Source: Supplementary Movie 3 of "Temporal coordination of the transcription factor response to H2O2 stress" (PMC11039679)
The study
The authors expose cultured human cells to hydrogen peroxide (H2O2), given as a single dose or produced continuously by an enzyme, and use live imaging and single-cell measurements to ask which transcription factors respond and when.

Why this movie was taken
It is one of four example movies of a single-dose series (50, 80, 100 and 300 µM); this one is 100 µM. The cells are MCF7, a human breast cancer line. Left panel, labelled FOXO1: FOXO1 tagged at its own gene with mVenus; the authors score its activity by the fraction in the nucleus rather than the cytoplasm. Right panel, labelled p53: an added p53-mCherry reporter, scored by its brightness in the nucleus. Both are shown in greyscale and appear to be the same field. The line also carries a nuclear marker, H2B-ECFP, not shown here. The study imaged every 20 min for 24 h; the printed clock runs from 00:00:00 to 24:00:00, and H2O2 was added at the 20-minute timepoint. No scale bar is given.

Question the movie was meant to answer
After one dose of H2O2, do FOXO1 location and nuclear p53 level change in individual cells, and if so, when and in which cells?

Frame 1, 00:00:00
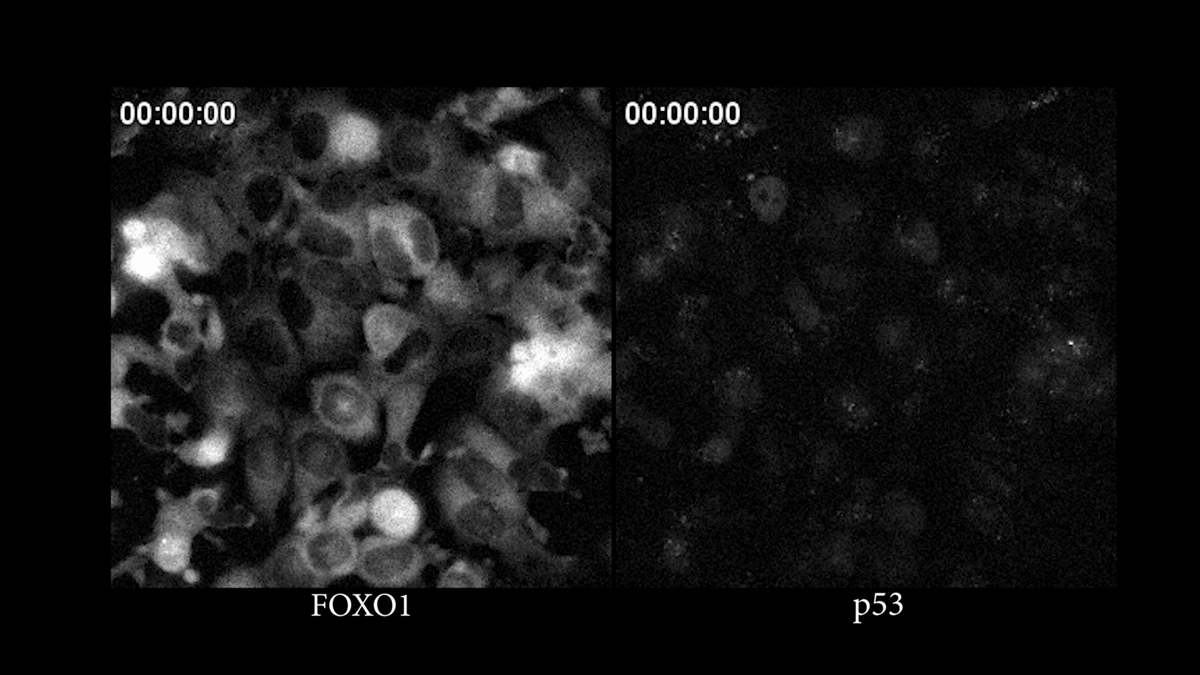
These MCF7 breast cancer cells carry two stress-responsive transcription factors that are held in check in different ways. In growing cells, AKT phosphorylates FOXO1, and 14-3-3 proteins then help keep it in the cytoplasm; MCF7's activating PI3K mutation favours this state. p53, which is wild type in this line, is made continuously but ubiquitinated by MDM2 and degraded, so its level stays low. Peroxide could release both: oxidative signalling can drive FOXO1 into the nucleus, while DNA damage kinases can stabilise p53. The experiment asks whether each cell uses one response, both in sequence, or neither.

The dose is still 20 minutes away, and both factors look mostly restrained. In most flat cells FOXO1 is excluded from the nucleus, which appears as a dark oval inside brighter cytoplasm, although exclusion is stronger in some cells than in others. p53 is barely detectable; a few nuclei hold a little, the clearest with dark, probably nucleolar, gaps, so cells already differ before treatment. Fine specks in the p53 channel are probably autofluorescent or reporter-containing vesicles, not nuclear p53. The very bright FOXO1 cells are rounded or piled up, so their brightness may reflect thickness and cannot be read as nuclear entry.

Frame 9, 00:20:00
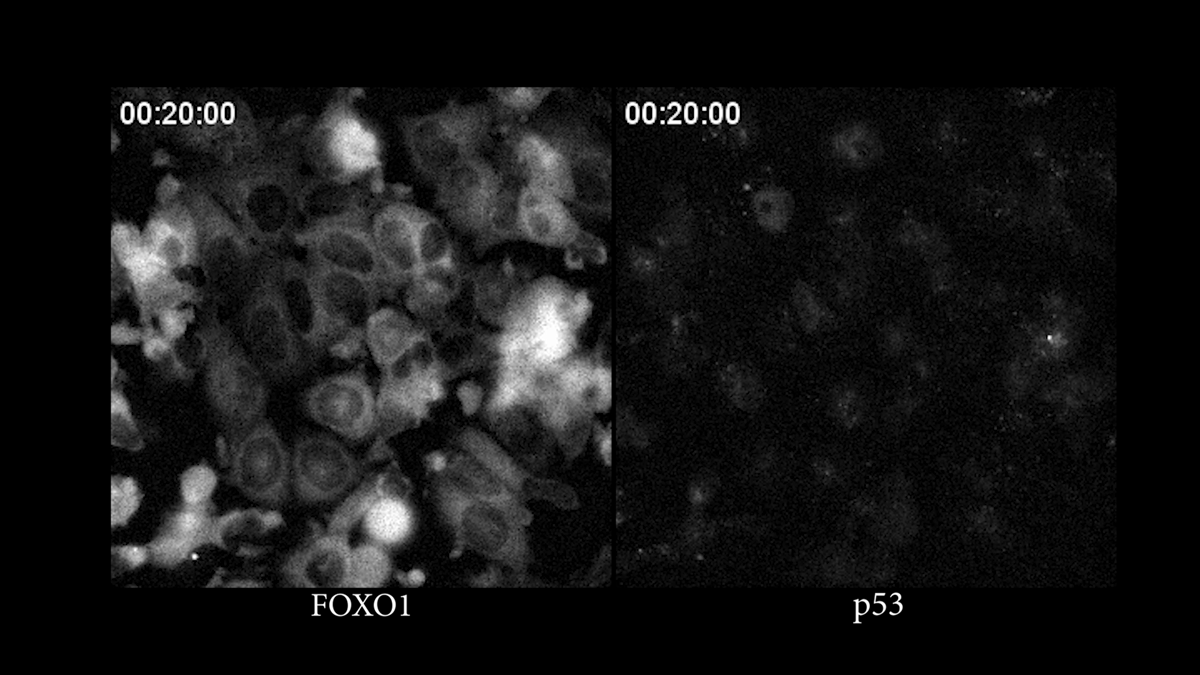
Neither factor has clearly responded, which fits this being the timepoint of the dose: the cells have had little or no time with peroxide. FOXO1 still sits mainly in the cytoplasm, and many flat cells keep a darker nucleus, so AKT and 14-3-3 restraint is probably intact. Two neighbouring cells in the lower part of the field now show a clearer nuclear outline with a faint bright centre, but a third cell nearby already had that pattern before the dose, and a change in focus or cell shape could expose it, so I would not call this import. p53 remains barely above background in the same few nuclei, with no new ones; its build-up by stabilisation would need more time.

What did change is cell shape. Several cells have pulled in their extensions, leaving wider gaps and a more compact outline. Ordinary motility, disturbance from handling or very early peroxide stress could each cause this, and the frames cannot separate them.

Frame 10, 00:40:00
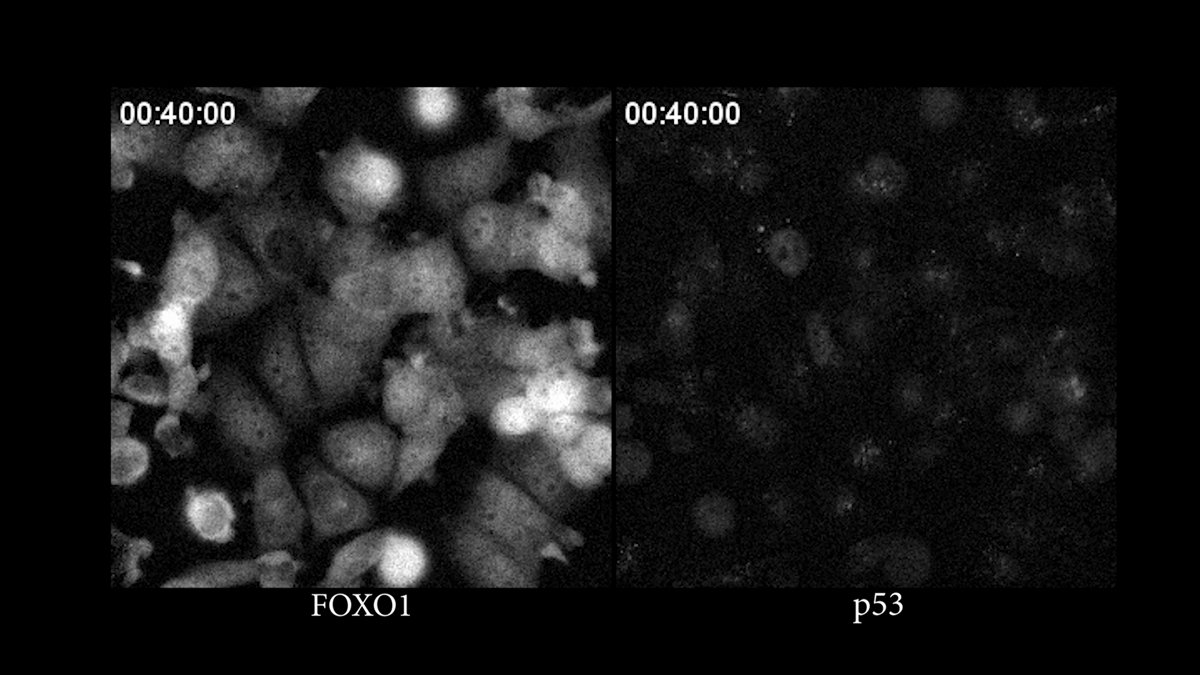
FOXO1 has started moving into the nucleus across most of the flat cells, within 20 minutes of the dose. The dark nuclear ovals have largely filled to about the brightness of the cytoplasm, so FOXO1 is close to even in the two compartments rather than concentrated in the nucleus. Many nuclei keep small dark spots, probably nucleoli; these suggest real nuclear FOXO1, although altered focus or thicker cells could exaggerate the loss of contrast. At least one cell in the upper left still has a darker nucleus, so the response is uneven.

Such speed fits relocation of existing protein. Peroxide-activated JNK or MST1 may loosen 14-3-3 binding, or FOXO1 cysteine oxidation may promote import; the movie cannot choose between them.

p53 lags. More nuclei are faintly visible as discs, but barely above background, and the field has shifted, so this is at most an early hint of stabilisation.

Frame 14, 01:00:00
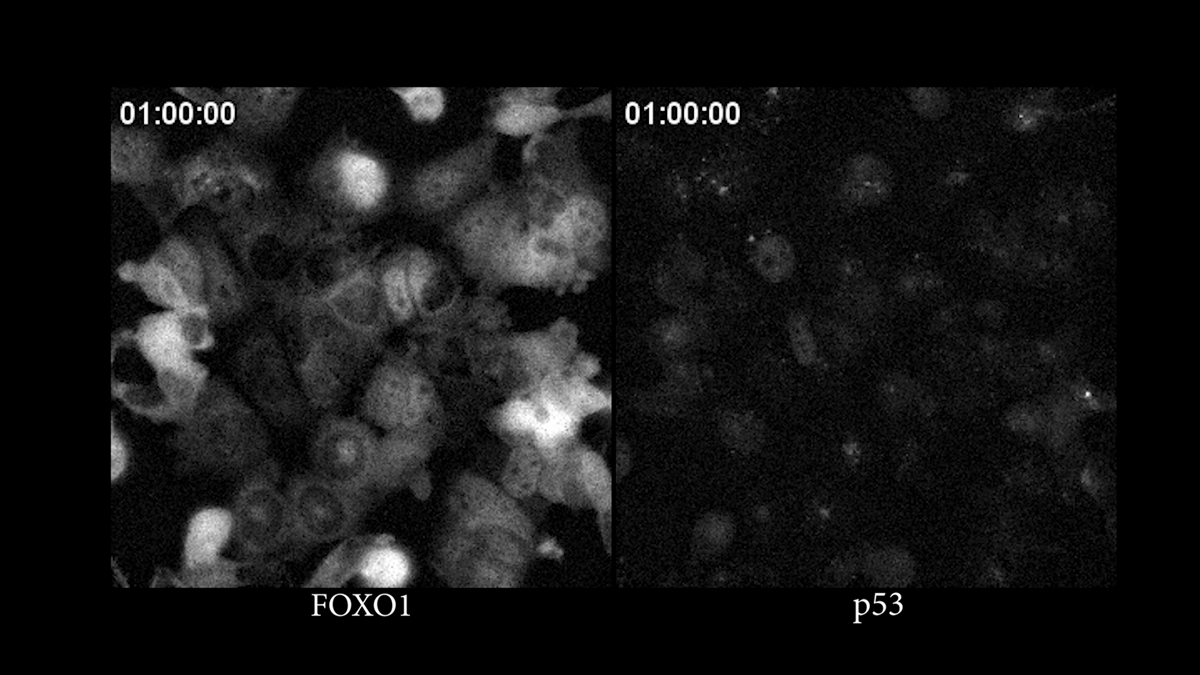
FOXO1 is being excluded from some nuclei again, so the entry seen 20 minutes earlier has partly reversed rather than advanced. Some flat cells keep it nearly even between nucleus and cytoplasm, but several in the upper middle show dark nuclei inside a brighter rim. Three neighbouring lower cells, nearly even at 00:40, again show a bright centre inside a dimmer nuclear ring, the pattern they had around the time of dosing. Reversal within the same cells favours brief entry followed by re-export, although cells that thickened and then flattened could add to it. In the study's 50 µM movie some flat cells show the same loss of exclusion at 00:40 and recover it by 01:00, so this first shift may be a mild, passing reaction. Peroxide can inactivate PTEN and raise AKT signalling, which might drive the re-export; disturbance from dosing could also explain a short-lived shift.

p53 remains faint in largely the same nuclei, with no convincing rise; detectable stabilisation has yet to develop. Some cells have spread back into gaps, suggesting their earlier retraction was partly reversible.

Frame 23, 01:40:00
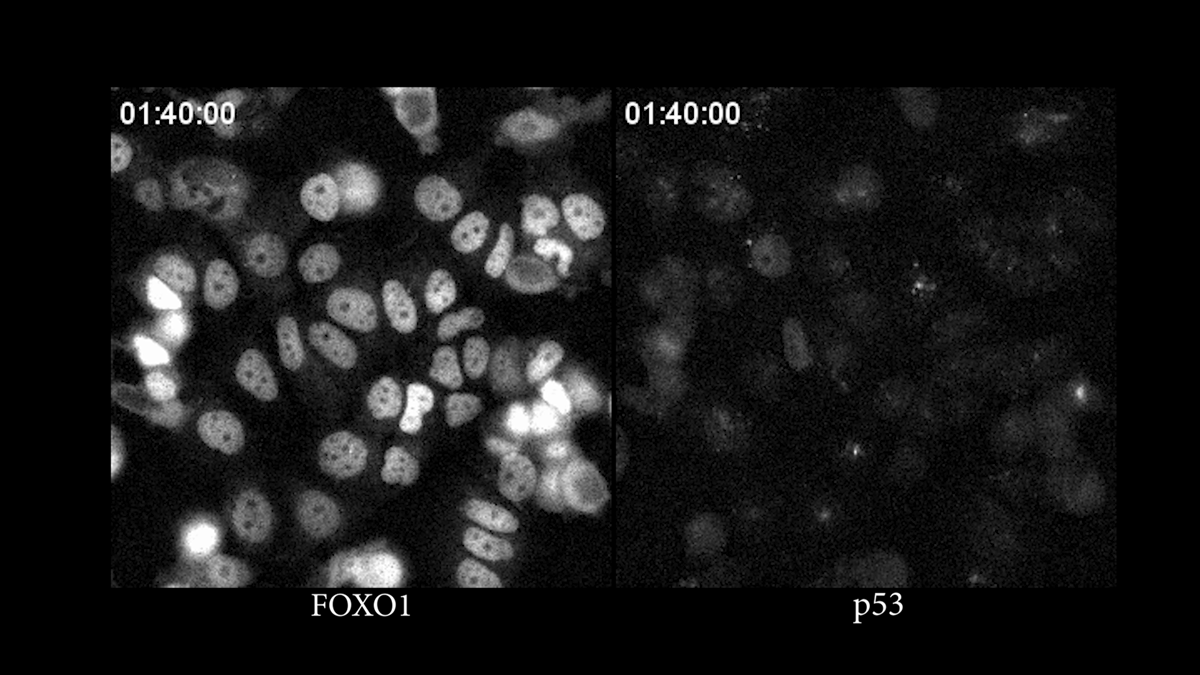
FOXO1 has now switched compartments in nearly every flat cell. Nuclei that were dark or level with the cytoplasm at 01:00 are bright, with dark, probably nucleolar, gaps, while the cytoplasm has emptied. This opposite change points to relocation of existing protein, with import now outweighing export, probably because 14-3-3 retention has been lost through reduced AKT signalling or stress-kinase activity.

Cells switch at slightly different times. Many were already nuclear by 01:20, an hour after the dose, while a central-left group was still partly cytoplasmic. One of these cells kept a dark nucleus at 01:20 and had filled it by 01:40, so an individual switch can take 20 minutes or less. A cell at the upper left still lacks clear nuclear FOXO1.

This strong import differs from the brief evening-out at 00:40: it came after exclusion had partly returned, and it leaves the nucleus clearly brighter than the cytoplasm.

p53 stays faint in largely the same nuclei, so this FOXO1 response precedes any visible p53 accumulation.

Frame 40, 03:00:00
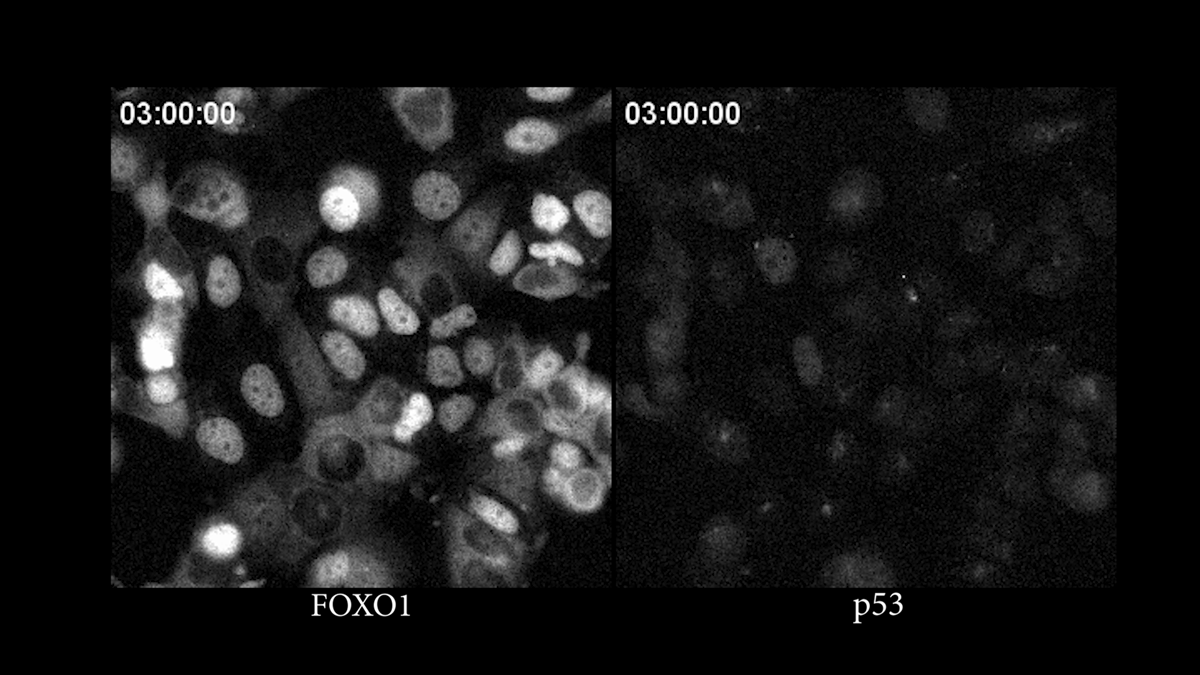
Individual cells are now sending FOXO1 back out of the nucleus, one by one, while many neighbours keep it in. A few lower cells began first, with nuclei dimming by 02:00 to 02:20. An upper-central cell went from nuclear at 02:00 to level at 02:20 and dark-nucleated by 02:40. By 03:00 cells in the right-hand cluster had followed. One upper-left cell switched between 02:40 and 03:00. The cytoplasm brightens as the nucleus empties, so this is export rather than degradation alone.

Each reversal takes about 20 to 40 minutes, so cells differ mainly in when they start. Probably each cell crosses a threshold as it clears peroxide and restores its redox balance, letting AKT phosphorylate FOXO1 again and 14-3-3 retain it. Touching cells can be in opposite states, so the timing seems set largely within each cell.

p53 shows no convincing rise. The two clearest p53 nuclei, visible since early on, belong to cells now losing nuclear FOXO1, but two cells cannot establish a link.

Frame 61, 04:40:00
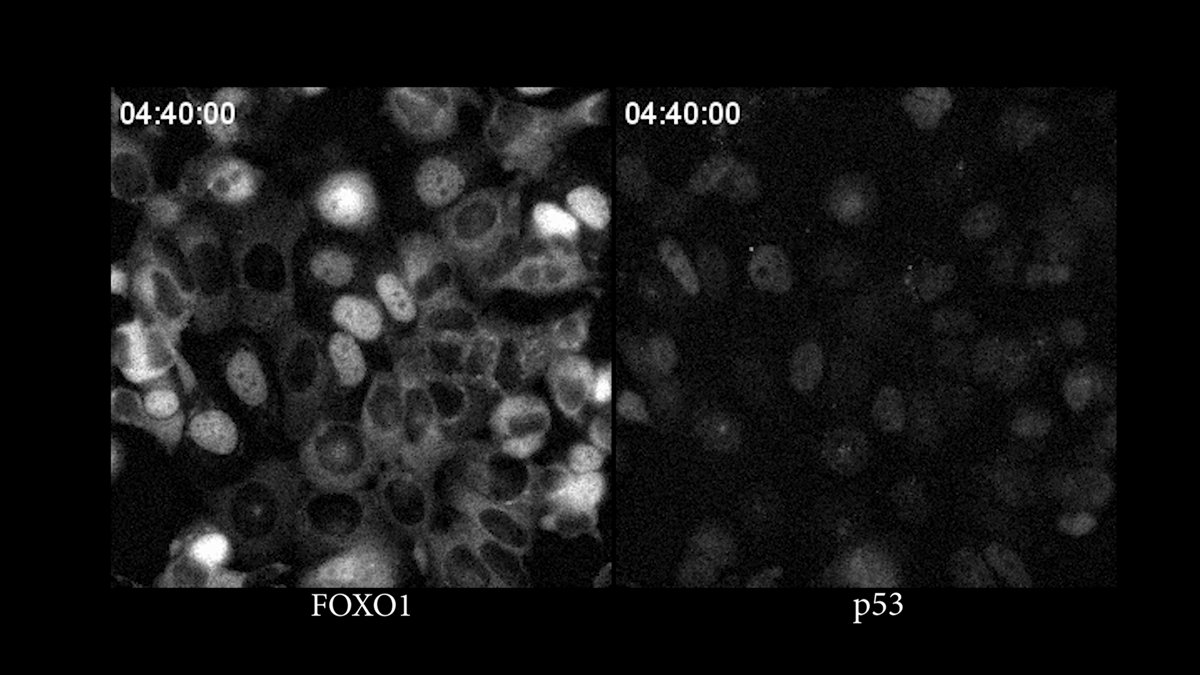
The cells are mostly leaving the FOXO1 phase, and p53 is starting to accumulate in some that have left it. Nearly all cells in the right-hand and lower groups now have dark nuclei inside brighter cytoplasm, while five or so central and left-hand cells still hold strong nuclear FOXO1, so the time to recovery varies widely. Slower peroxide clearance or peroxiredoxin recovery could explain these holdouts. Recovery is not strictly one-way: the lower of the two early p53-bearing cells regained nuclear FOXO1 by 03:40 and lost it again between 04:20 and 04:40.

p53 now rises modestly but visibly. An elongated nucleus at the left brightens steadily from 03:40, and several others emerge by 04:40, mostly where FOXO1 is cytoplasmic; the FOXO1 holdouts remain nearly p53-dark. That suggests sequential responses within a cell. Damage kinases probably restrain MDM2, and p53 may build up only once protein synthesis or redox state recovers. Cells also spread and close gaps, so flattening may sharpen some nuclei.

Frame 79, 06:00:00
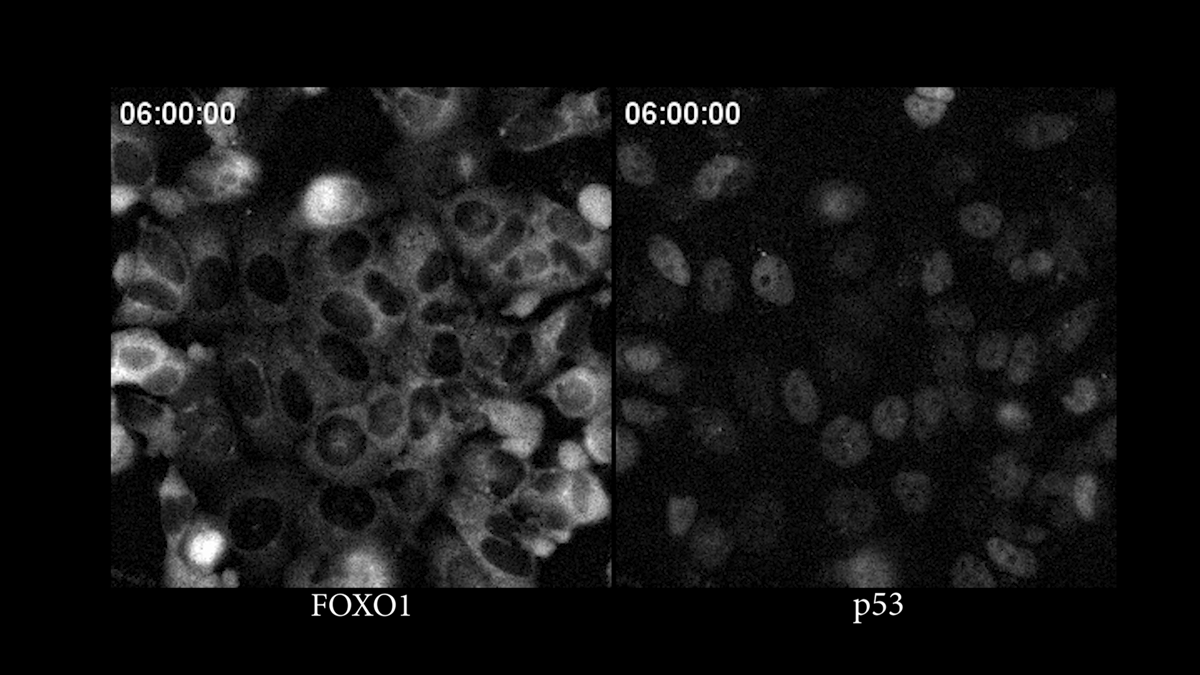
The last large group of cells has ended its FOXO1 response. Most central and left-hand holdouts lost nuclear FOXO1 almost together, between 04:40 and 05:00, and all but a few had clear dark nuclei by 05:20. A lower-left cell held on until after 05:40 and is now roughly level, and one compact upper-right cell still looks bright. Near-simultaneous export among neighbours weakens my suggestion that timing is set largely within each cell. Shared local conditions, such as joint peroxide clearance, or a common history could also align them. Restored AKT and 14-3-3 control remains the likely mechanism.

p53 meanwhile rises gradually in many nuclei, most clearly in cells that were already FOXO1-cytoplasmic at 04:40. The former central holdouts remain faint, although their FOXO1 left up to an hour ago. p53 accumulation therefore does not immediately follow FOXO1 exit; these cells may be delayed or may respond weakly. Its slower climb fits protein accumulating as MDM2-driven degradation falls, whereas FOXO1 mainly relocates.

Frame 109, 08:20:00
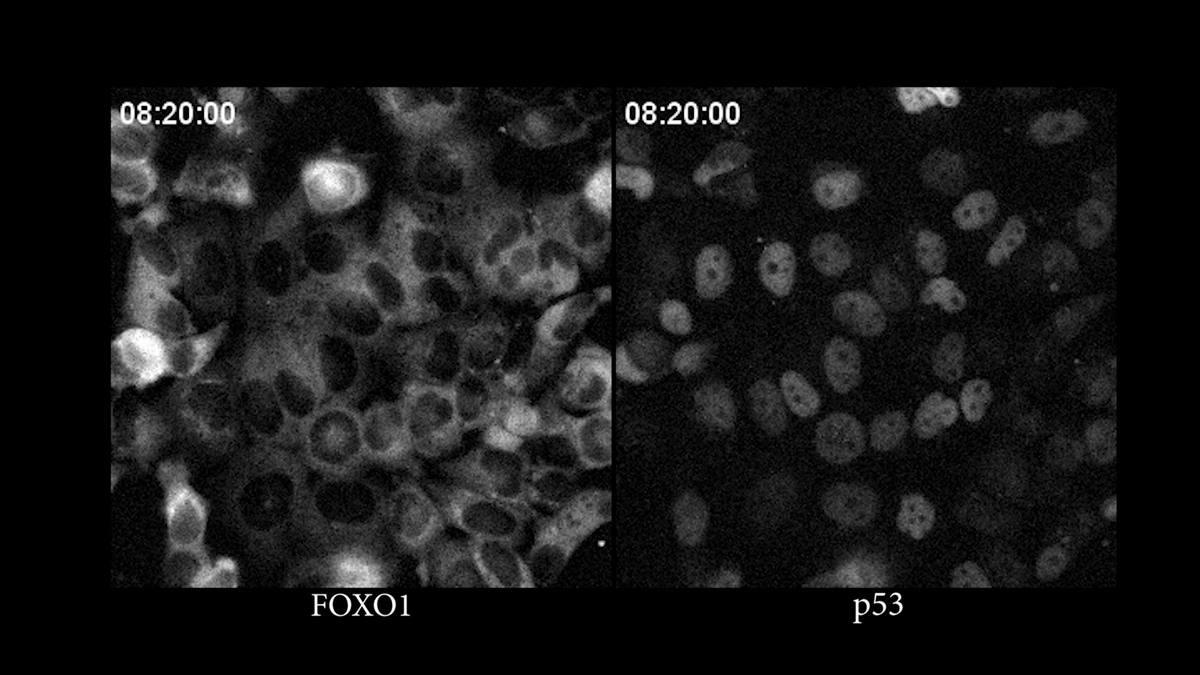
P53 activity is passing from the cells that released FOXO1 early to those that released it late. In right-hand and lower-right cells, where FOXO1 had mostly left by about 04:40, p53 peaks between roughly 06:00 and 07:20 and falls to a fraction of its peak by 08:20, completing a pulse. The elongated left-hand nucleus that led the rise also fades from about 06:40, and a large lower-left nucleus makes a small rise and begins to decline. FOXO1 stays excluded from the fading right-hand nuclei, whose outlines remain visible, so loss of focus is an unlikely cause; p53-induced MDM2 probably restores degradation.

Meanwhile the central and left-hand former holdouts, still faint at 07:00, become visible by about 07:20 and clear by 08:00 to 08:20, more than two hours after FOXO1 left. They were delayed rather than unresponsive; either recovering synthesis or relief from an oxidative block could explain the delay. Early release does not always mean a short pulse: the upper-left nucleus with p53 since before the dose released FOXO1 early and is still gaining.

The very bright rounded lower-left cell has respread, and two dark nuclei now lie there. Division is possible, but without H2B I cannot exclude an uncovered neighbour.

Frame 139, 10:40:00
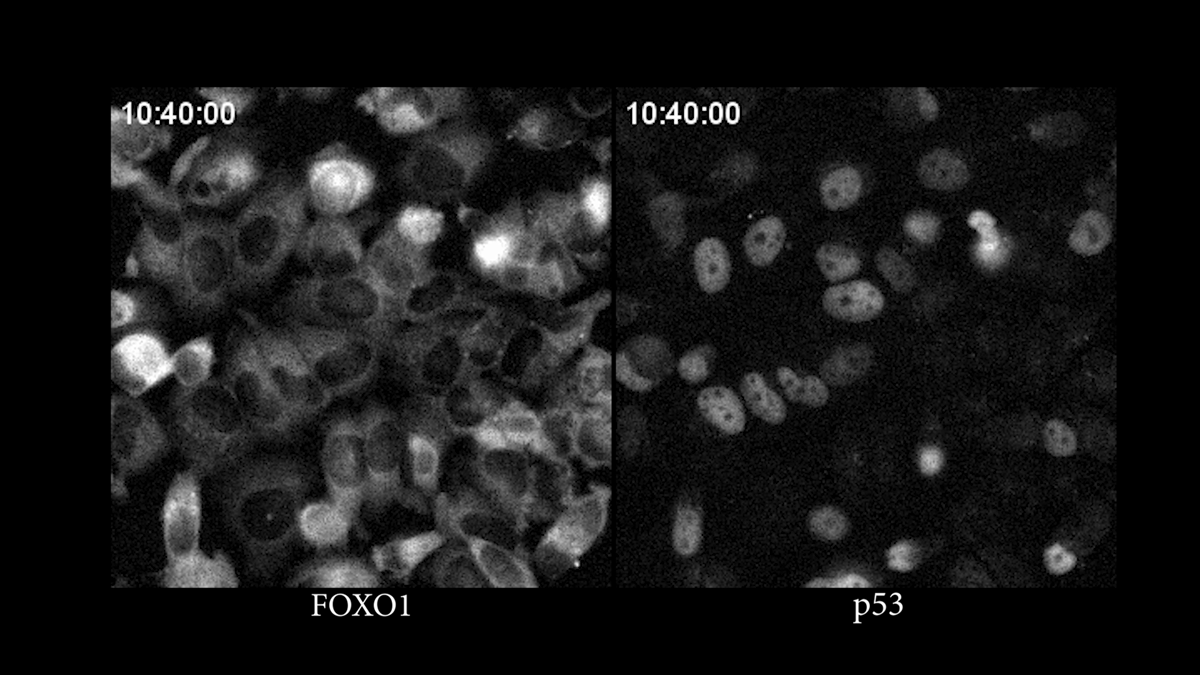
P53-bearing cells are now splitting between sustained accumulation, decline and apparent death. The right-hand and lower-right nuclei that pulsed first stay near background. Most former FOXO1 holdouts in the centre and left still hold p53 or gain more, suggesting continued damage signalling against MDM2. A middle group is falling: several lower-central nuclei peak around 08:00 to 09:00 and are faint by 10:00 to 10:20. p53 pulses therefore end in successive groups of cells; p53-induced MDM2 probably ends each one, although changed synthesis could contribute.

Beginning near 09:00, an upper-right p53-bearing cell rounds up and its nucleus compacts. The elongated nucleus beside it is still intact at 10:00 and joins a bright, multilobed body by 10:20. Irregular surfaces, small fragments and condensed nuclei favour apoptosis over mitosis. Their brightness probably reflects compaction, not new p53 or FOXO1 activation, and p53 need not have caused the deaths. Several lower p53-bearing cells also contract by 10:20 to 10:40; these could be dying or contracting reversibly.

FOXO1 remains largely cytoplasmic in the surviving flat cells. A few nuclei contrast less than at 08:20, too slightly to call a second wave.

